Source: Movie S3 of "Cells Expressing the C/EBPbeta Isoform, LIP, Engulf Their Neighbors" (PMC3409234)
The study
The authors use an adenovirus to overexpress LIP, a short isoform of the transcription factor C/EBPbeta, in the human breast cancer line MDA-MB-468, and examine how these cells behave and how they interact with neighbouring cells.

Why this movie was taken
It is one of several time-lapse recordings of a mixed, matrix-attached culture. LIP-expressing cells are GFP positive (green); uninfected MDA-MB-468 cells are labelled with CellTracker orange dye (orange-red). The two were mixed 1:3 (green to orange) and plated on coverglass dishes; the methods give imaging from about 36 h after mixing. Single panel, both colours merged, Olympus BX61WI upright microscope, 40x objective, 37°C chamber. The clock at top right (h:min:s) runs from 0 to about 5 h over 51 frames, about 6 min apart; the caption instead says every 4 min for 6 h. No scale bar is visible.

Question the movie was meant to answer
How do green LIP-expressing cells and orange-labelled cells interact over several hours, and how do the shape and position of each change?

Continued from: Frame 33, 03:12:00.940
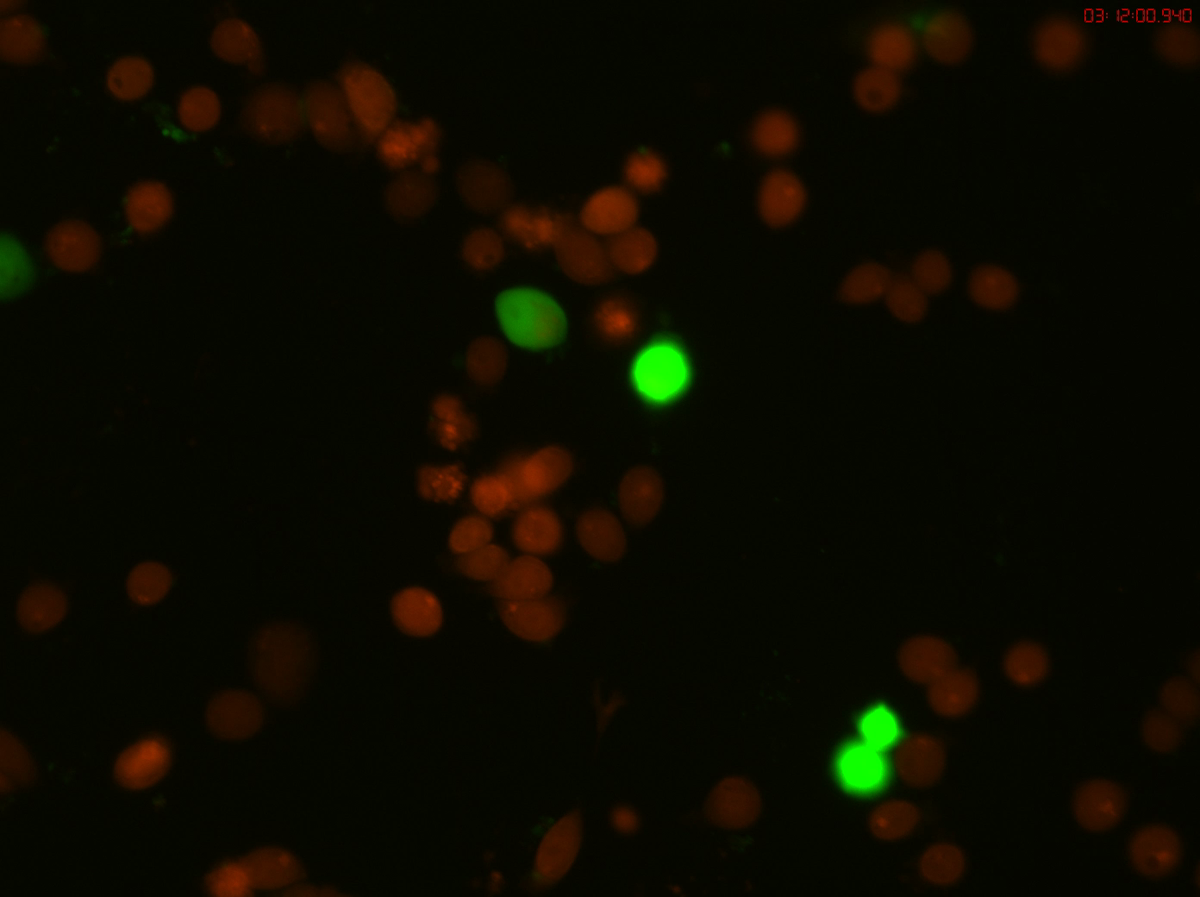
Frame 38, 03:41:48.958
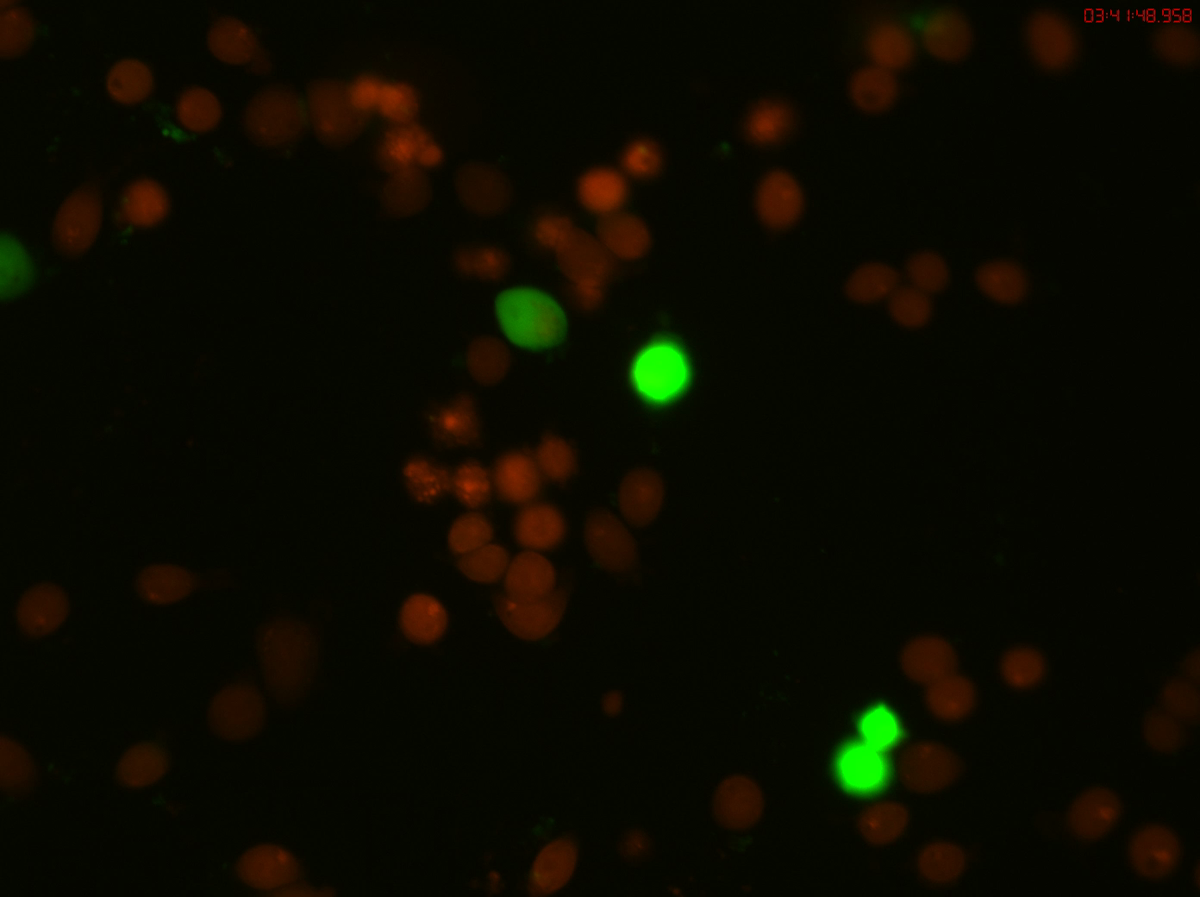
Death keeps spreading among the uninfected cells, one at a time. In the upper-left clump, the neighbour I called intact rounds up by about 3:18 and then splits into lobes beside the earlier fragmenting cell. In the lower clump, a third dyed cell turns granular over the same first steps, next to the two already blebbing. Near the former host, a round dyed cell becomes lobed by about 3:30. The remains of the one beside the compact LIP cell dim and shrink, then drift against the dyed cells above the host by about 3:42, like loose apoptotic debris.

Two cells reach detachment. At lower left, the lobed cell lying over its partner is gone by 3:30, leaving that partner smooth, and the granular cell at the bottom edge has gone by 3:36. Failures next to failures could reflect local signals or shared conditions, or simply chance in crowded clumps.

Survivors are still active: a cell near the left-edge LIP cell elongates, and another at lower left grows a thin process. Damage is therefore not uniform, though dye or light stress remains possible.

The host's faint outline stays oval and its dyed patch persists. GFP is not renewed after 3:12, so LIP cells can be followed only coarsely, with no engulfment of the nearby debris seen.

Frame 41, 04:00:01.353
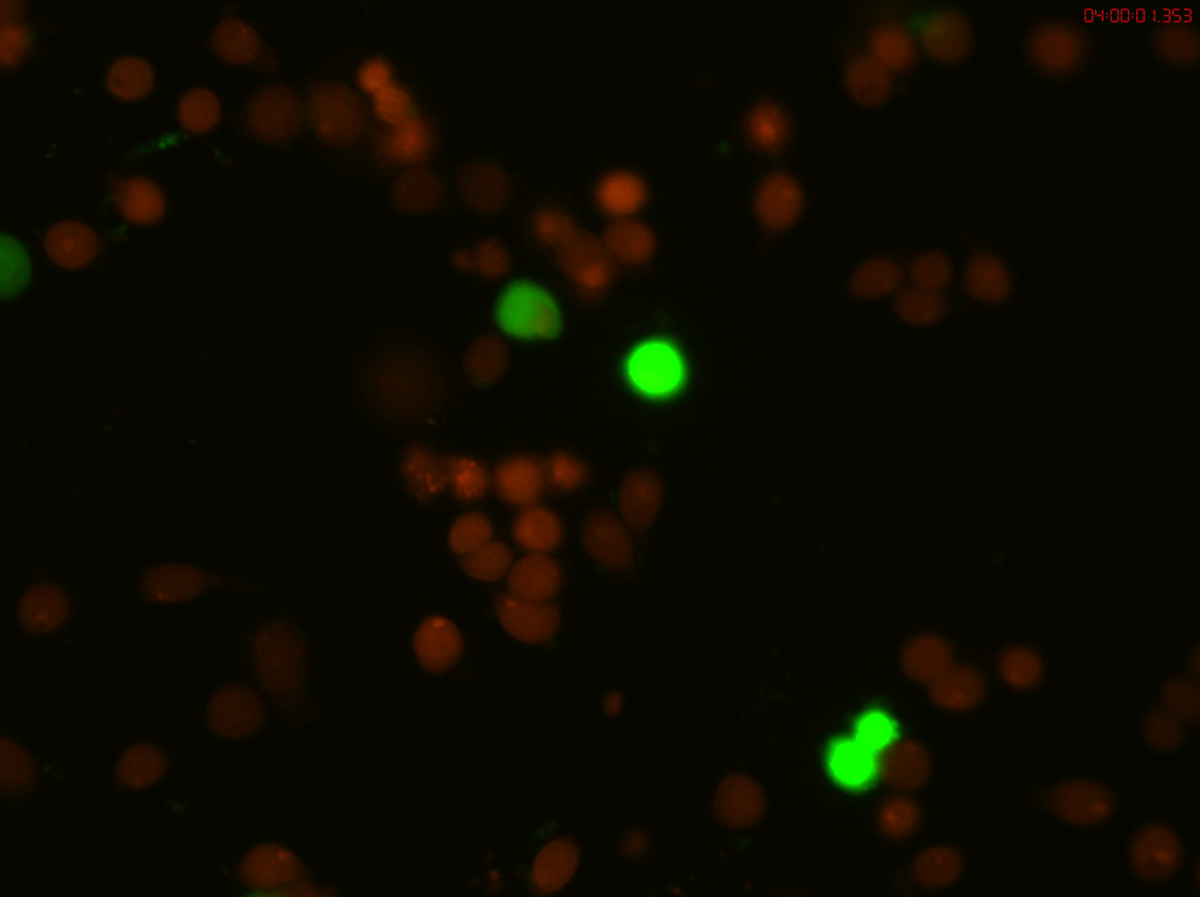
Death among the uninfected cells again reaches its detachment stage. The lobed cell above the lower clump swells into a dim, blurred disc by about 3:54, then drifts away and fades further. That is a cell lifting out of focus, which supports reading earlier disappearances as loss of adhesion. Near the former host, a small dyed cell breaks into lobes at about 3:48 and is gone by the next interval. The lower clump's upper-right member, already rough at 3:42, is plainly lobed by 3:54, beside cells that remain smooth.

Survivors remain motile. The lower-left cell lengthens its process, one at lower right becomes spindle-shaped, and a lone cell closes on the right-hand trio. The cell elongated near the left-edge LIP cell rounds up again, so that extension was transient.

The host turns from lemon-shaped to rounder and slightly angular in the last interval, as its faint outline in the dye picture also shows. GFP, renewed at 4:00, is thin over the dyed patch. That persisting overlap fits a piece of the earlier inner cell displacing host cytoplasm, rather than new engulfment, though surface residue is possible. A dyed cell below the touching LIP pair rounds up and brightens without being enclosed.

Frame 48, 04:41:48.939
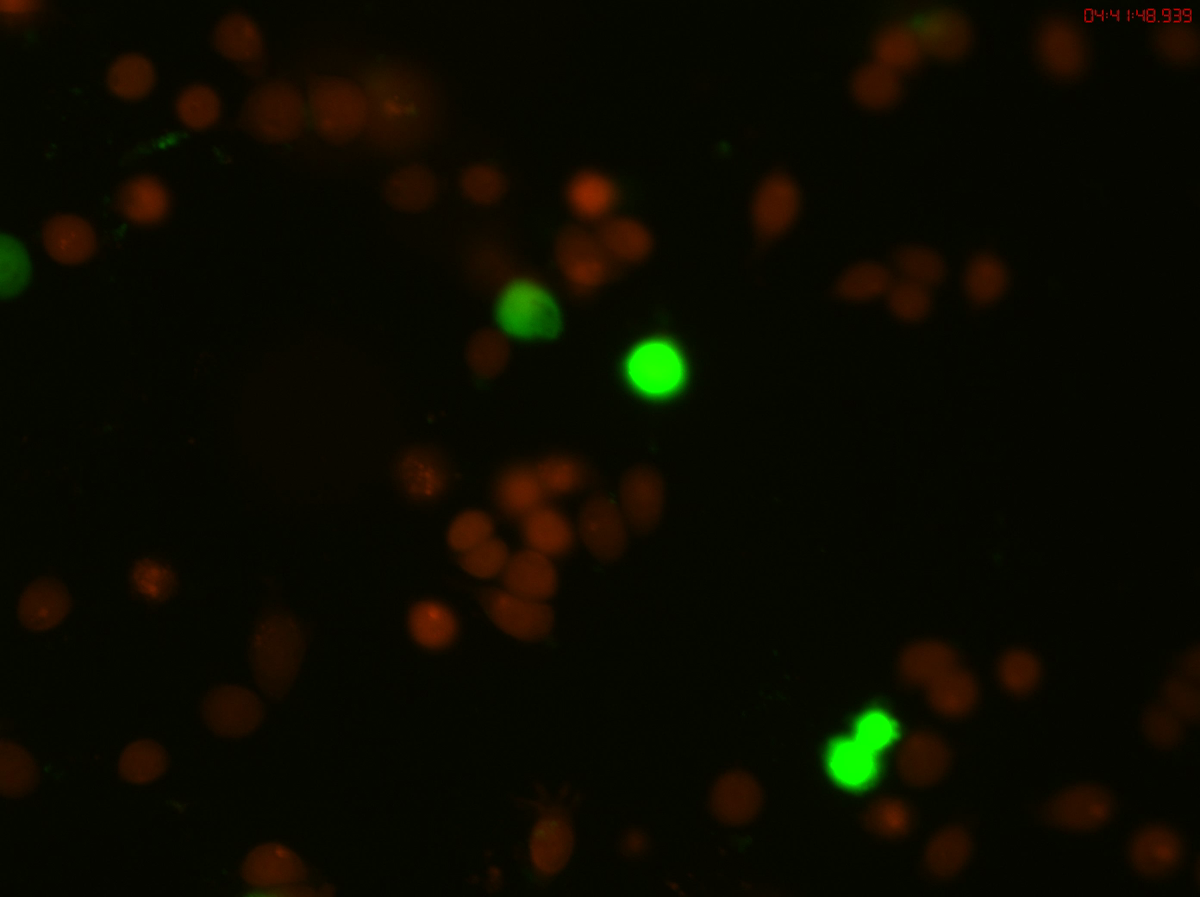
The former host begins to contract while dying uninfected cells keep losing their grip on the matrix. In the dye picture its faint outline shrinks and rounds from about 4:12 to 4:36, and the dyed patch moves from the edge toward the centre of the body instead of fading. The host is probably drawing in its margin around the retained material. The sharp GFP-poor sector is the picture taken at 4:00, now out of step with the cell, so it does not show clearance. Drifting debris overlaps the host near the end and blurs the view.

One of the two granular cells beside the lower clump lifts off, blurring at about 4:24 and then widening into a faint drifting disc. The lobed cells nearest the host and one in the upper right follow the same course. The fragmented cells in the upper-left clump merge into a swollen blur with a few bright granules. The lower-left cell I called a motile survivor retracts its process within 6 minutes, rounds up and turns granular, so active protrusion did not predict survival.

Other dyed cells remain dynamic. One at the bottom shows fine finger-like extensions, either filopodia or retraction fibres, and a member of the right-hand trio tapers. No new engulfment appears.

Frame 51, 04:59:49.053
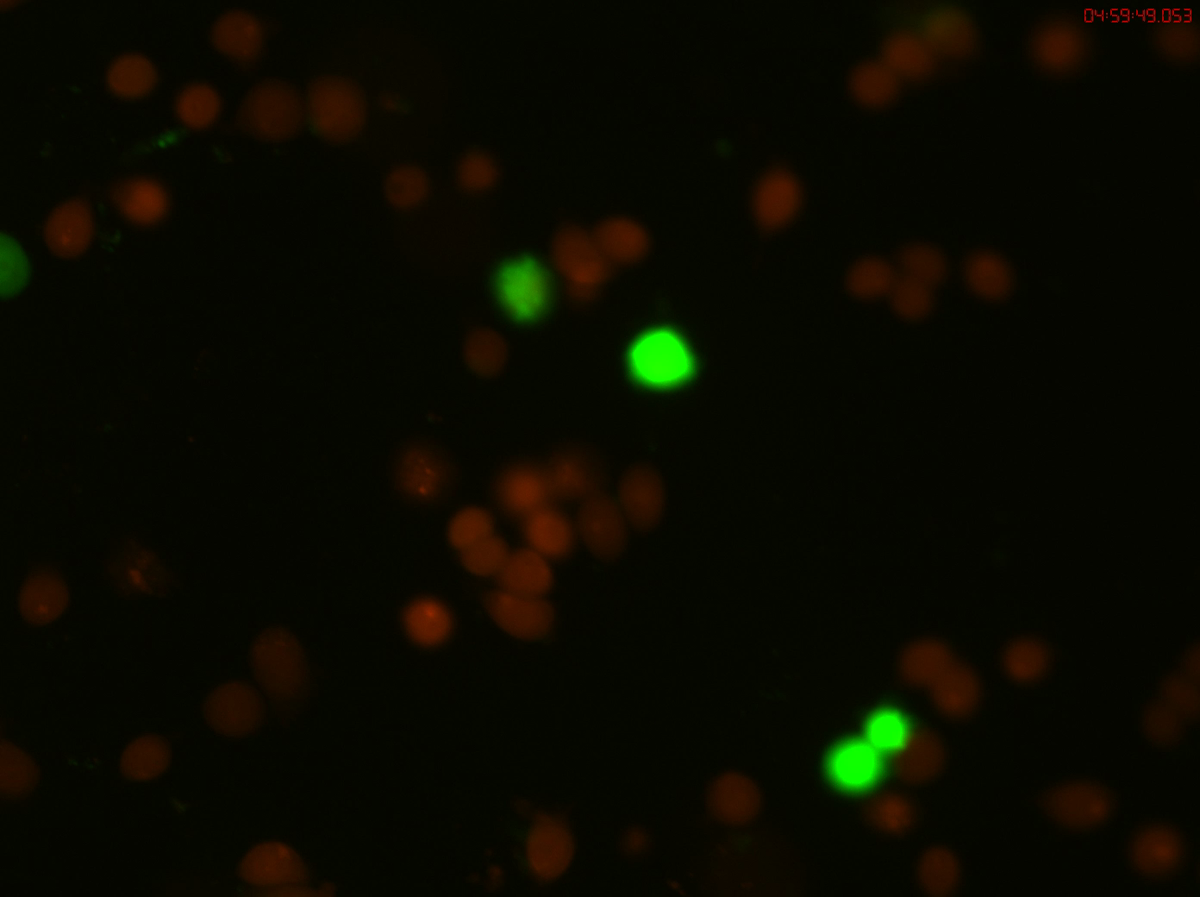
The LIP host itself now appears to be failing, some 2.5 to 3 hours after its inner cell emerged. The GFP picture renewed at 4:48 shows a contracted, lobed and granular body in place of the smooth cell recorded at 4:00. This completes a shrinkage already visible in its faint outline, rather than a sudden collapse. The dye is now spread over much of the body instead of forming a patch at one edge. Its outline stays compact to 5:00, though GFP is not renewed again. This resembles the blebbing of the dyed cells, so early apoptosis is likely; GFP still present at 4:48 means its membrane was not grossly ruptured then. The other LIP cells have also shifted or changed outline since 4:00, so focus may contribute, but they stay smooth. My picture of LIP cells as uniformly resilient needs revising; whether the earlier enclosure harmed this host is unknown.

Uninfected cells keep detaching: a bright round one above the host's neighbours vanishes by 4:48, the lower-left granular cell swells and fades, and another in the lower clump roughens and blurs. Survivors retract their extensions, including the taper in the right-hand trio and, partly, the fine fingers of the bottom cell. No new engulfment appears.

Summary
In this mixed MDA-MB-468 culture, LIP cells carry GFP and uninfected cells carry CellTracker dye. The dye picture is renewed every 6 min, but the GFP picture only about every 48 min (0:00, 0:48, 1:36, 2:24, 3:12, 4:00, 4:48), so LIP cells are seen at seven moments and their apparent stillness and sudden jumps are not real. At the start, one dim, spread LIP cell already surrounds a dyed cell, and its low-GFP cavity shifts together with that cell by 0:48. Between 1:48 and 2:00 the inner cell squeezes out through a narrow opening. The host's faint outline in the dye picture fills the cavity by about 2:00 to 2:06, and GFP shows a smooth oval at 2:24. A small dyed piece, well under a tenth of the original signal, stays within the host's outline. The released cell turns lobed from about 2:06, blurs from 2:42 and is gone by 3:00.

Uninfected cells meanwhile extend and retract processes, brush past neighbours and leave clumps, probably by actin protrusion and contraction against weak adhesion. A few bleb or look granular within the first half hour; from about 2:00 many bleb, fragment, swell into blurred discs and detach, consistent with apoptosis, though no death marker was used. The compact, bright LIP cells stay rounded but shift and change projections between GFP pictures. The former host contracts from about 4:12 and is lobed and granular by 4:48, so LIP cells are not uniformly resilient.

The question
The movie answers this partly. It shows one probable cell-in-cell pair, with the LIP cell outside (0:00 to 1:36), ending in mostly complete release (about 2:00) with a fragment probably retained, rather than visible digestion of the whole cell. The host changes from a spread cell around a cavity to a smooth oval (2:24), a lemon shape (3:12), a rounder angular body (4:00), then a lobed one (4:48). Other LIP–dyed contacts form or break without engulfment. Dyed cells visibly change shape and position, and many die and detach; the sparse GFP sampling prevents a fair comparison of activity.

The movie does not show how engulfment begins, and widefield imaging cannot exclude a pocket open to the medium or residue stuck to the host. With one event and no control-virus cells, it cannot show that LIP caused the enclosure.

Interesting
First, the inner cell came out in two parts and blebbed as or soon after it left, and its host deteriorated 2 to 3 h later. In entosis, inner cells can escape without signs of degeneration (PMC7563411), so this exit may instead be expulsion of a dying cell. Enclosure, or the retained piece, may also have harmed the host. In another recording from this study, an LIP host holding two dyed bodies also rounds, roughens and disappears. Causation is unknown. Confocal imaging with a membrane label, a lysosomal pH sensor and a caspase reporter, over many pairs, would separate these.

Second, dyed cells far from any visible LIP cell died one by one, sometimes beside earlier failures. Soluble signals, dye toxicity or light damage could explain this. Widespread failure is clear, its cause is not. Dyed-only cultures, unimaged fields, conditioned medium and annexin V would help.

Third, the host was dimmer and more spread than the compact, bright LIP cells. High viral load or LIP level may cause rounding, leaving moderate expressers able to engulf. This is speculative with so few cells; in another recording from this study a bright LIP cell extends and retracts processes vigorously. Renewing GFP at every time point and titrating LIP and GFP-only virus, then relating LIP level to shape and engulfment in single cells, would test it.

